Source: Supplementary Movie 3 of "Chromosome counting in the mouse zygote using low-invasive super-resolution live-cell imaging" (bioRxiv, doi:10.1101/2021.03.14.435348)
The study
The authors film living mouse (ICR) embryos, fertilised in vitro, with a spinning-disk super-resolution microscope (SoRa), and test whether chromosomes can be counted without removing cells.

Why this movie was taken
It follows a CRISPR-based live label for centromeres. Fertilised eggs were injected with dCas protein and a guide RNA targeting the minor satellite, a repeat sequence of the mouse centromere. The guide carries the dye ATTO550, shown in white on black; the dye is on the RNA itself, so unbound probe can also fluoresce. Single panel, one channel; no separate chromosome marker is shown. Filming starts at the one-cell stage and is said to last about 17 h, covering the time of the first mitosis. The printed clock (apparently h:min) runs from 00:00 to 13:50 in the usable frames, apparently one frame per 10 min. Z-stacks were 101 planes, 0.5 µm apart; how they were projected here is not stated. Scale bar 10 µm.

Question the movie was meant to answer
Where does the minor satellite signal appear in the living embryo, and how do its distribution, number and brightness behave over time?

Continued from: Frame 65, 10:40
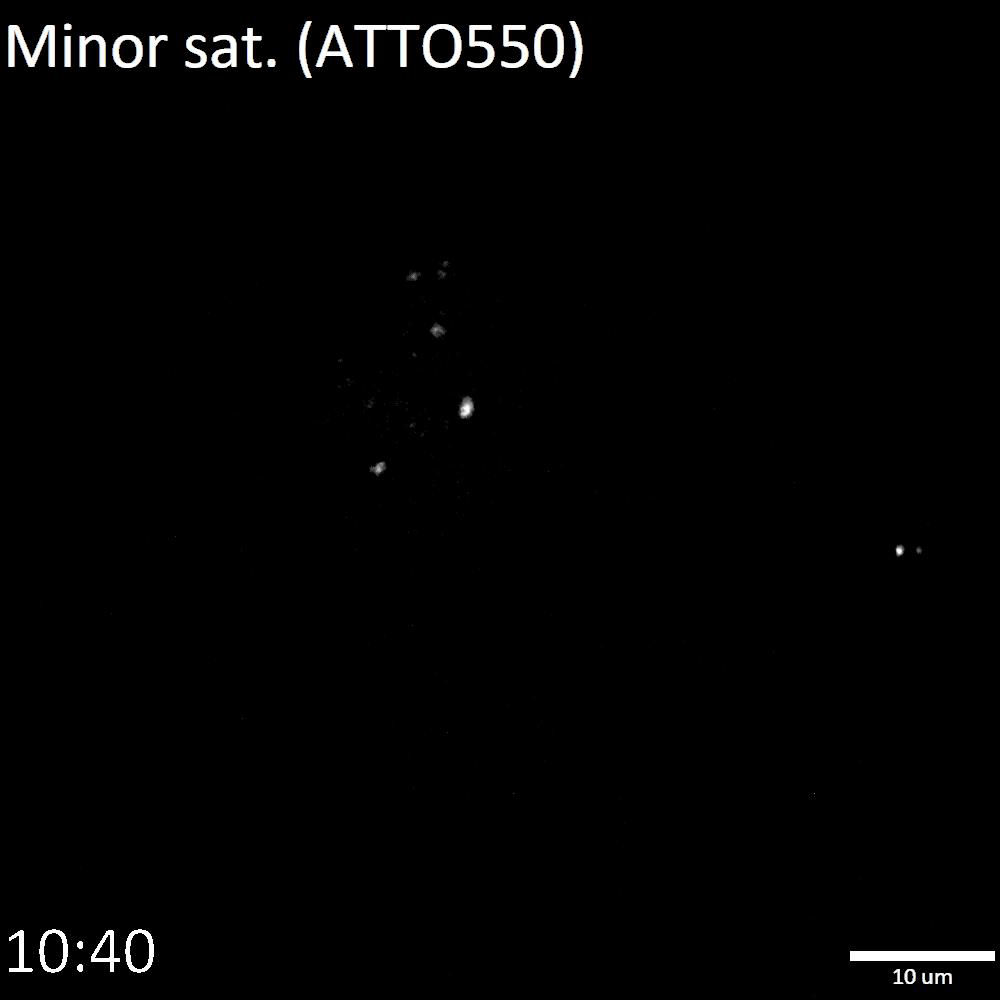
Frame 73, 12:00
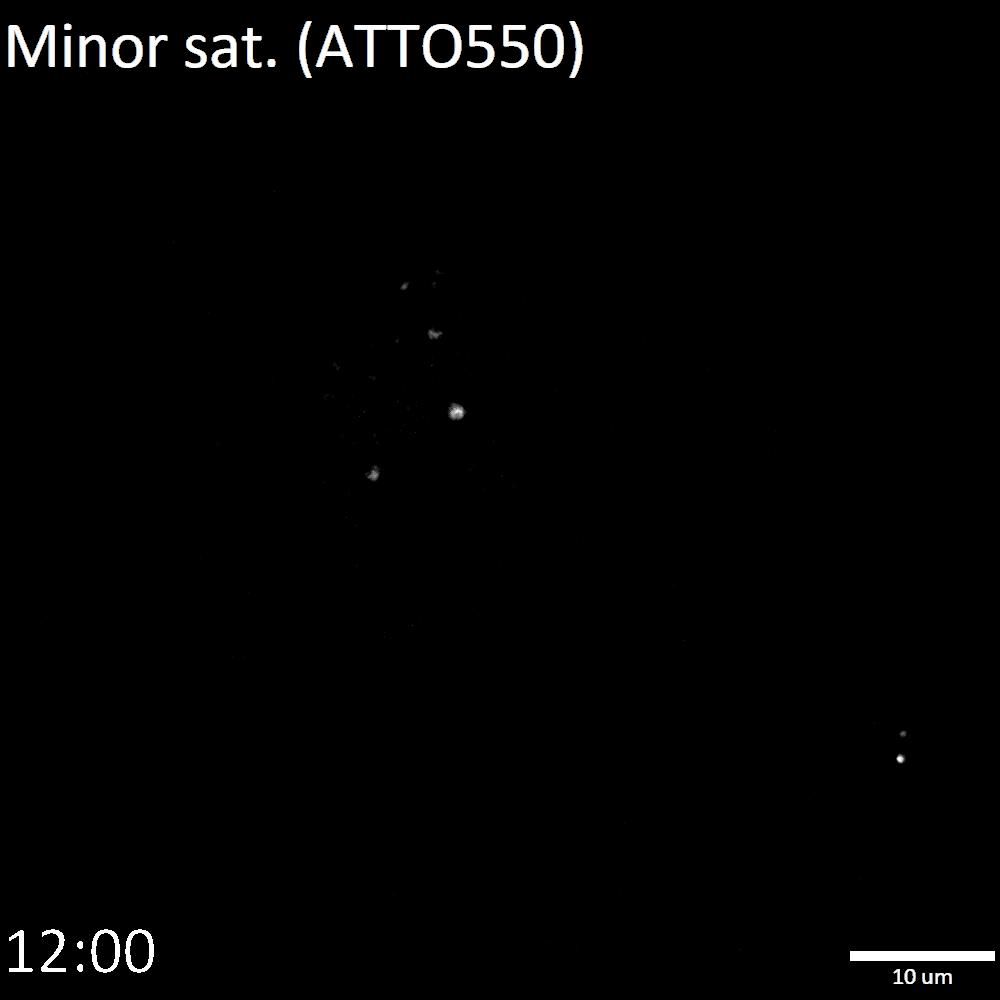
The daughter nucleus stays in interphase, with its remaining centromere clusters keeping the same arrangement. The spacings among the four clearest foci end within about 0.3 µm of where they began, and step by step they vary by up to about 0.5 µm around a steady mean. The two main clusters, roughly 7 µm apart, reach 7.7 µm at 11:00 and return to 6.9 µm by 11:10, so chromatin still moves locally, or tilts, without lasting rearrangement. Mouse two-cell embryos are known to have a long G2, so this nucleus may already be replicated. No focus resolves into clear sisters, but resolution and cohesion could both explain that.

The minor satellite label keeps weakening. The brightest cluster shrinks from an oval about 1.5 µm long to a dimmer, rounder spot of about 1.1 µm, and the far and interior foci nearly vanish. Continued bleaching or probe loss fits better than reorganisation, since the layout holds; the labelled count is now far below any real centromere number.

The distant pair wanders back and forth over 10 µm or more and turns, largely as a unit. Its two spots are probably joined or share one small mobile body, free of this nucleus.

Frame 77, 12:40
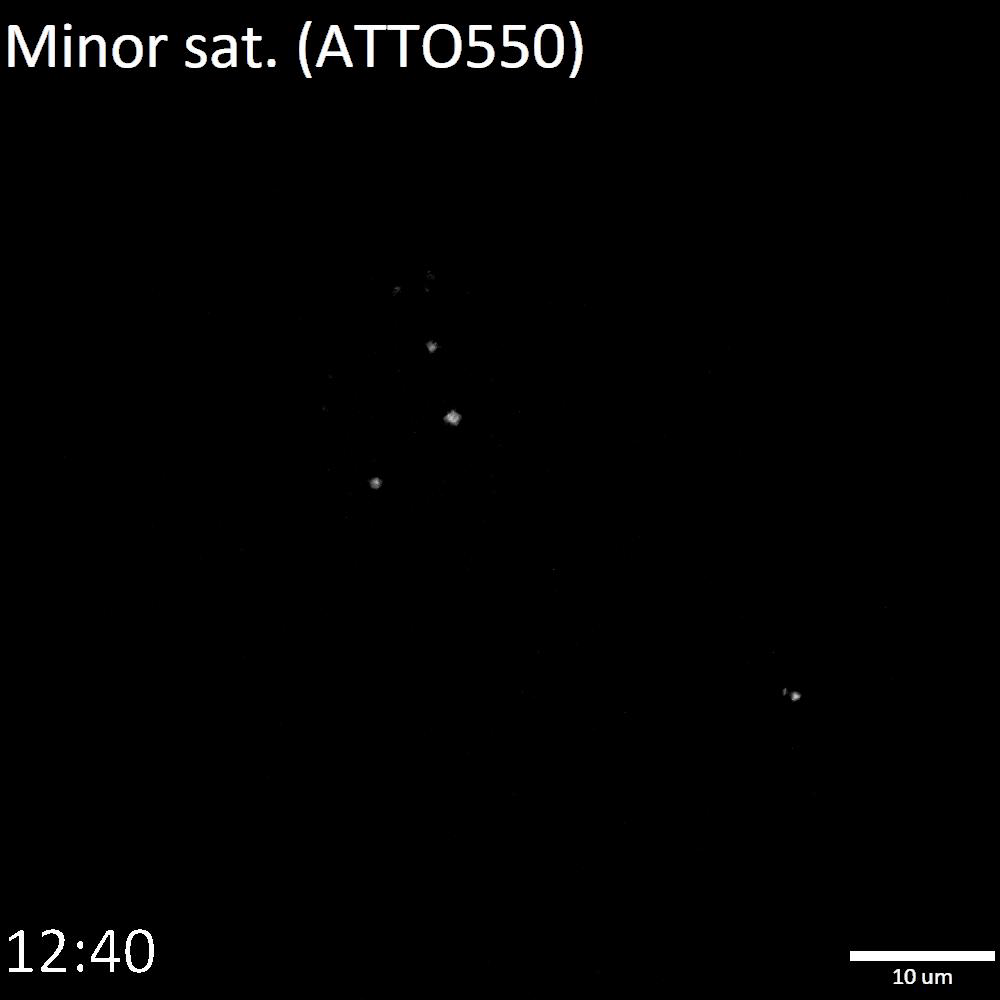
The daughter nucleus remains in interphase, with no mitotic gathering, and most of its centromere layout holds. The two main clusters stay about 7 µm apart, but between 12:30 and 12:40 the neighbouring third cluster comes about 0.5 µm nearer the brightest one and as much farther from the far group. This shift is no larger than the brief excursions seen before 12:00, so local chromatin movement or tilt could cause it and it need not be lasting.

The second and third clusters lose their ragged outlines and become small, compact spots by 12:40. Their chromatin may have condensed, but loss of faint edge signal would look similar. The brightest cluster strengthens at 12:10 and then dims, so its fading is not steady. A few very weak foci remain in the far group: centromeres can persist after their label becomes hard to detect.

The distant pair jumps nearly 9 µm by 12:10, then turns by about 60°, its projected spacing halving to about 0.8 µm. A small tumbling body fits, rather than separating centromeres.

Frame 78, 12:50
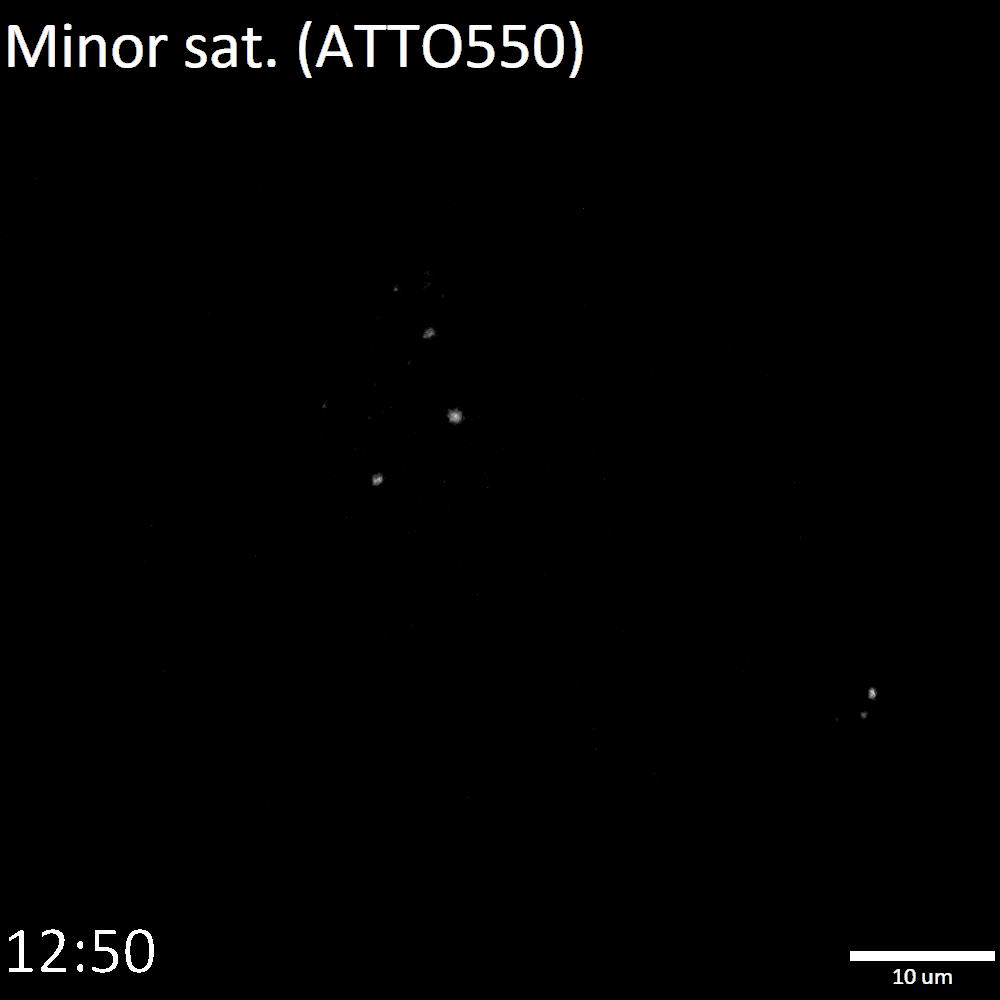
The daughter nucleus remains in interphase with no mitotic gathering, but one centromere cluster moves on its own. The third cluster comes back about 1 µm toward the far group, reaching about 6 µm from the brightest cluster, while the two main clusters hold their 7 µm spacing and the far group barely moves. This reverses the approach seen by 12:40. A tilt should have shifted its neighbours too, so local motion of compliant chromatin now looks more likely, though its cause is not visible. The cluster also lengthens slightly, so the compact shape I noted at 12:40 was not lasting condensation.

The distant pair travels about 5 µm and swings by roughly 90°, its spacing widening from 0.8 to about 1.7 µm. Together with the earlier halving, this supports a small tumbling body. A weak third spot appears about 2 µm from its dimmer member; it may be part of the same body seen at a new angle, or movement during the z-stack.

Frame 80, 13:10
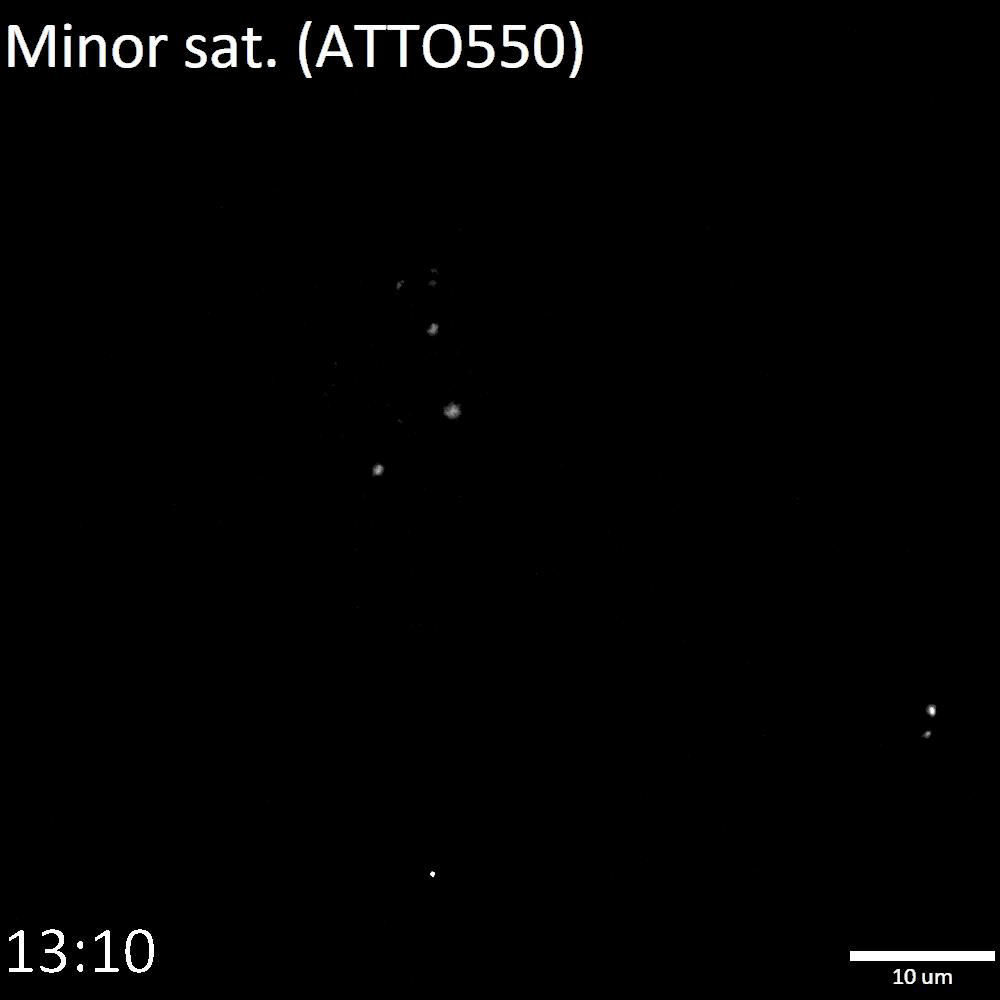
The daughter nucleus is still in interphase, and its centromere layout is again nearly fixed. The two main clusters lie 6.5–7 µm apart and the third stays about 6 µm from the brightest, so its return by 12:50 is not reversed. Any local pull on it has probably eased.

The labelled foci vary without a steady trend. The brightest cluster is compact at 13:00, then broader and dimmer by 13:10, while the second dims and becomes compact again. Three weak centromere foci remain in the far group, so label dropout is incomplete. Depth, packing or weak signal could explain these changes.

The distant pair turns about 35° and back while keeping its roughly 1.6 µm spacing, and travels almost 4 µm after 13:00, again as one small mobile body. Its third spot is fainter and closer at 13:00, then lost.

A tiny, sharp spot appears only at 13:10, some 32 µm from the nucleus. It may be a passing aggregate or a detector event and should not be counted as a centromere.

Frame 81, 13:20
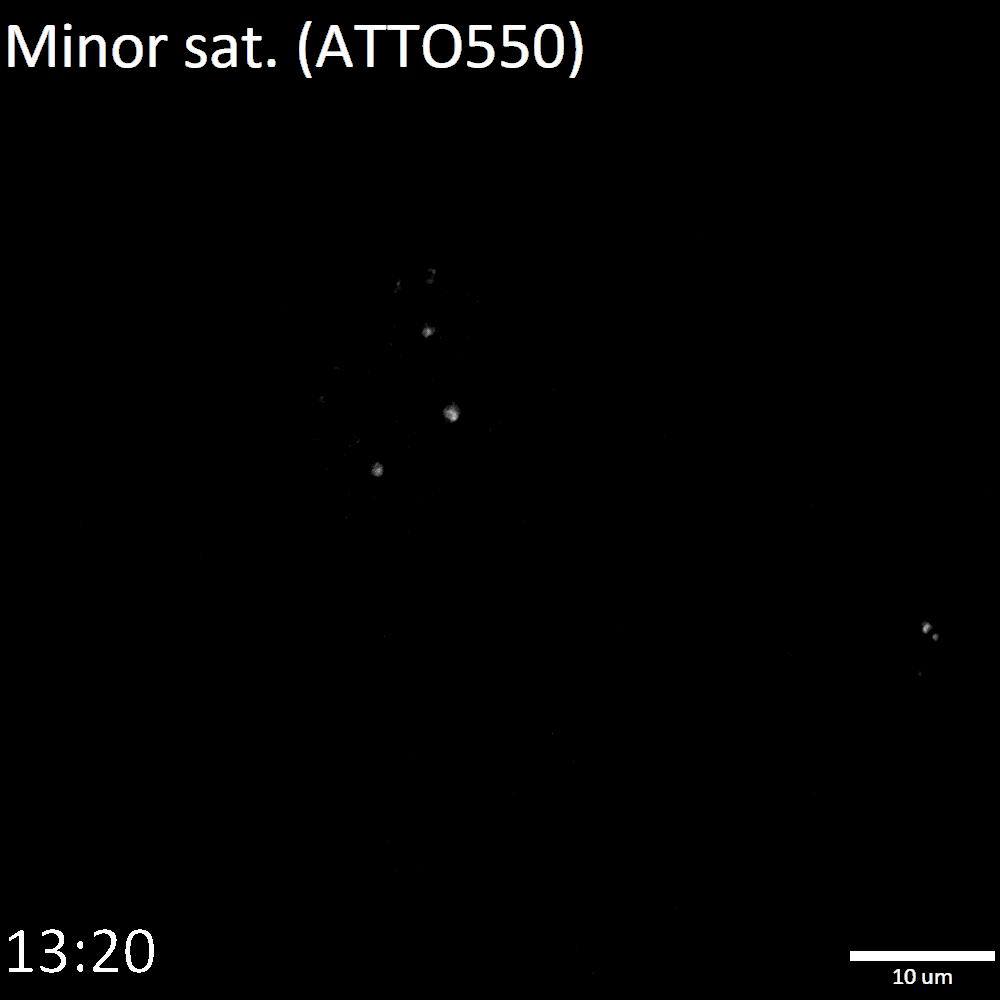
The daughter nucleus is still in interphase, and its centromere layout barely changes. The two main clusters remain about 6.4 µm apart, and the third stays about 6 µm from the brightest after a shift of only 0.3 µm, so local movement of this chromatin remains small.

Beyond the main clusters and the far group, several barely detectable foci lie along the side of the nucleus next to the second cluster. They are probably weakly labelled centromeres, although noise could account for some. The count therefore depends on the detection threshold, and dropout may be less complete than the obvious foci suggest.

The distant pair moves about 5.5 µm while the nucleus stays put. It turns by roughly 50°, and its projected spacing halves to about 0.85 µm, again fitting a tumbling body. A weak third spot reappears nearly 3 µm away, perhaps a dim part of that body or separate debris. The tiny sharp spot of 13:10 is gone, supporting its exclusion as a centromere.

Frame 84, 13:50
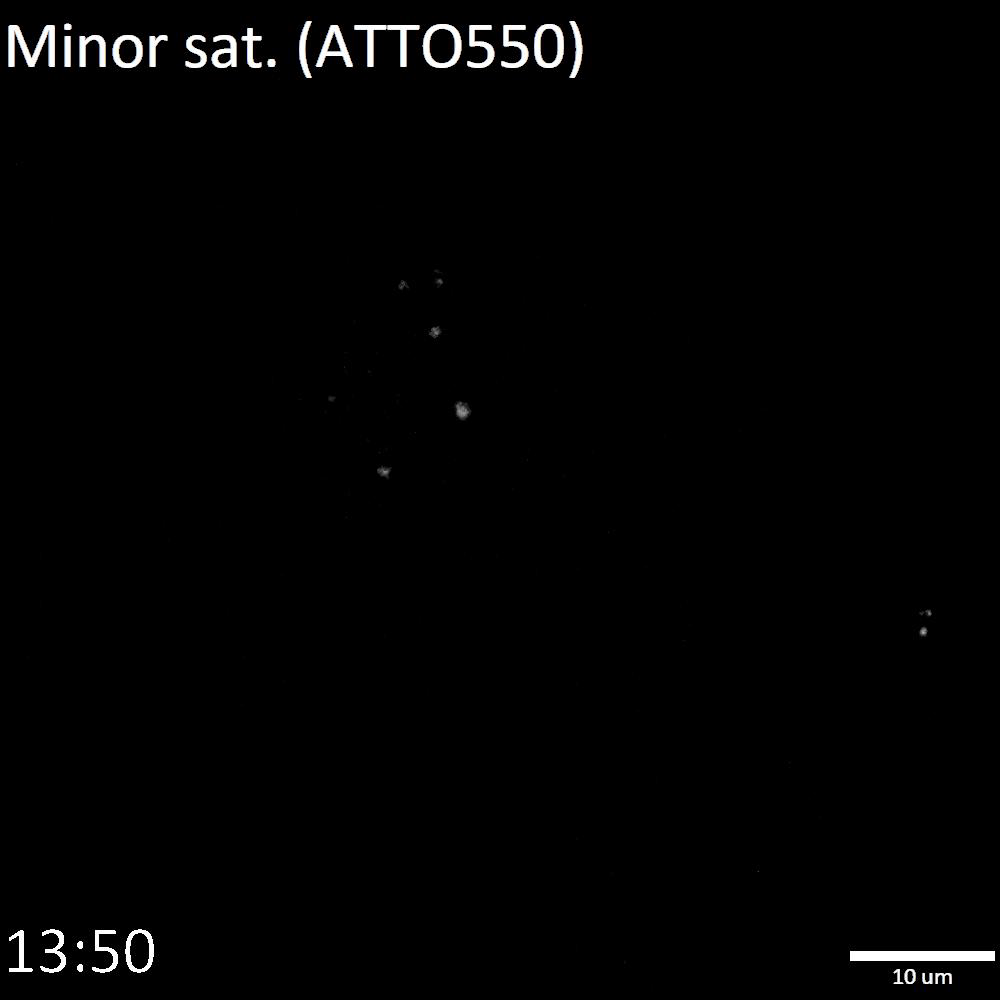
The daughter nucleus is still in interphase at 13:50, with no gathering toward a second mitosis. The nucleus drifts only about 0.5 µm; its two main clusters end nearly 7 µm apart, and the third stays about 6 µm from the brightest. At 13:30 the brightest cluster sits about 0.5 µm nearer the second cluster and farther from the third, then returns, another brief local excursion.

Two weak foci beside the second cluster keep their places through 13:40, and one is still clear at 13:50. They are therefore probably weakly labelled centromeres, making noise a poor explanation for those two. Two of the three far-group foci still lie about 0.9 µm apart, as they did at 13:10, so this close pair is stable; replicated sisters or adjoining centromeres both fit. The label has thus lasted through one division, but few of the expected 40 centromeres remain countable.

The distant pair moves 2–4 µm per step, and its weak third spot accompanies it through 13:40, changing sides as it turns. This favours a part of the same tumbling body over my separate-debris alternative.

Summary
The probe concentrates on centromeric minor satellite, while unbound probe probably fills intact nuclei as haze, so one dye reports both centromeres and the nuclear barrier. At 00:00 the zygote holds two pronuclei, with centromeres mostly ringed around probable nucleolus precursor bodies. From 00:10 some clusters in the larger pronucleus stretch, detach and recoil, and the main precursor body loses contrast from about 01:10. Haze leaves the larger pronucleus progressively from about 01:40 and is gone by 02:10; the smaller dims at 02:10 and loses its haze by 02:20, marking envelope breakdown. The parental sets share one band by 02:40, presumably gathered by spindle microtubules, which are unlabelled. Anaphase probably starts at 03:30, with two separated sets by 03:40. By 04:10 haze fills both daughter nuclei. The visible one grows rapidly until about 05:00 and, by 07:00, its centromeres again outline probable precursor bodies. It then stays in interphase to the end of the recording at 16:50 with a largely stable layout, apart from local shifts, while its label fades. The sister nucleus leaves view by 04:50.

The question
The movie answers this partly. Distribution is clear: foci lie at precursor-body surfaces and elsewhere in the pronuclei (00:00–02:00), as in fixed zygotes (PMC3517311), join a metaphase band (02:40–03:20), pass to both daughters (03:40–04:10), then spread and regroup (04:50–07:00). Number comes closest in mitosis: roughly 50–60 foci in the band and at anaphase onset, then about 30 per set at 03:40, against about 80 sister centromeres and 40 per set. Interphase counts are lower: about ten in the smaller pronucleus and 25–35 in the daughter at 04:50. Pairs merge and reappear, so focus count is not centromere count; even fixed-cell labelling gives about 16 spots per pronucleus (PMC3517311). Brightness is uneven. Haze fades from the start and foci fade later, leaving about half a dozen clear ones by 10:40. Bleaching and probe loss cannot be separated, and without a chromosome marker specificity is inferred here. The mobile pair seen from 04:40 is probably probe aggregate: similar mobile spots in the study's two-colour movie carry no histone signal.

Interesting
1. The larger pronucleus loses its haze before the smaller: it leaks from about 01:40 and is empty by 02:10, while the smaller empties by 02:20. Local mitotic activation or nuclear size may set the order. I am confident of the order here, not its cause or generality. Filming a lamina marker with an inert nuclear protein every minute in many zygotes would test it.

2. Centromere clusters stretch to 2–3 µm and recoil before envelope breakdown (00:10–00:50, 01:10–01:50). Forces on compliant chromatin, or early condensation, could cause this. I am moderately confident of the stretching, since projection and motion interfere. Faster imaging with a chromatin marker, plus microtubule, actin or condensin inhibition, would help.

3. A few foci greatly outshine the rest in the larger pronucleus, at the ends of the metaphase plate and in the daughters. The brightest stretches at 03:30 and an outsized focus then appears in each set, so at least this one is probably inherited as sisters. A 3D metaphase reconstruction from the same study also shows two outsized foci at opposite ends. They may be clusters or unusually long repeat arrays; minor satellite copy number varies more than tenfold between inbred strains (PMC8052823). The unevenness is clear, its cause is not. Minor satellite FISH with CENP-A staining on chromosome spreads would separate the two.

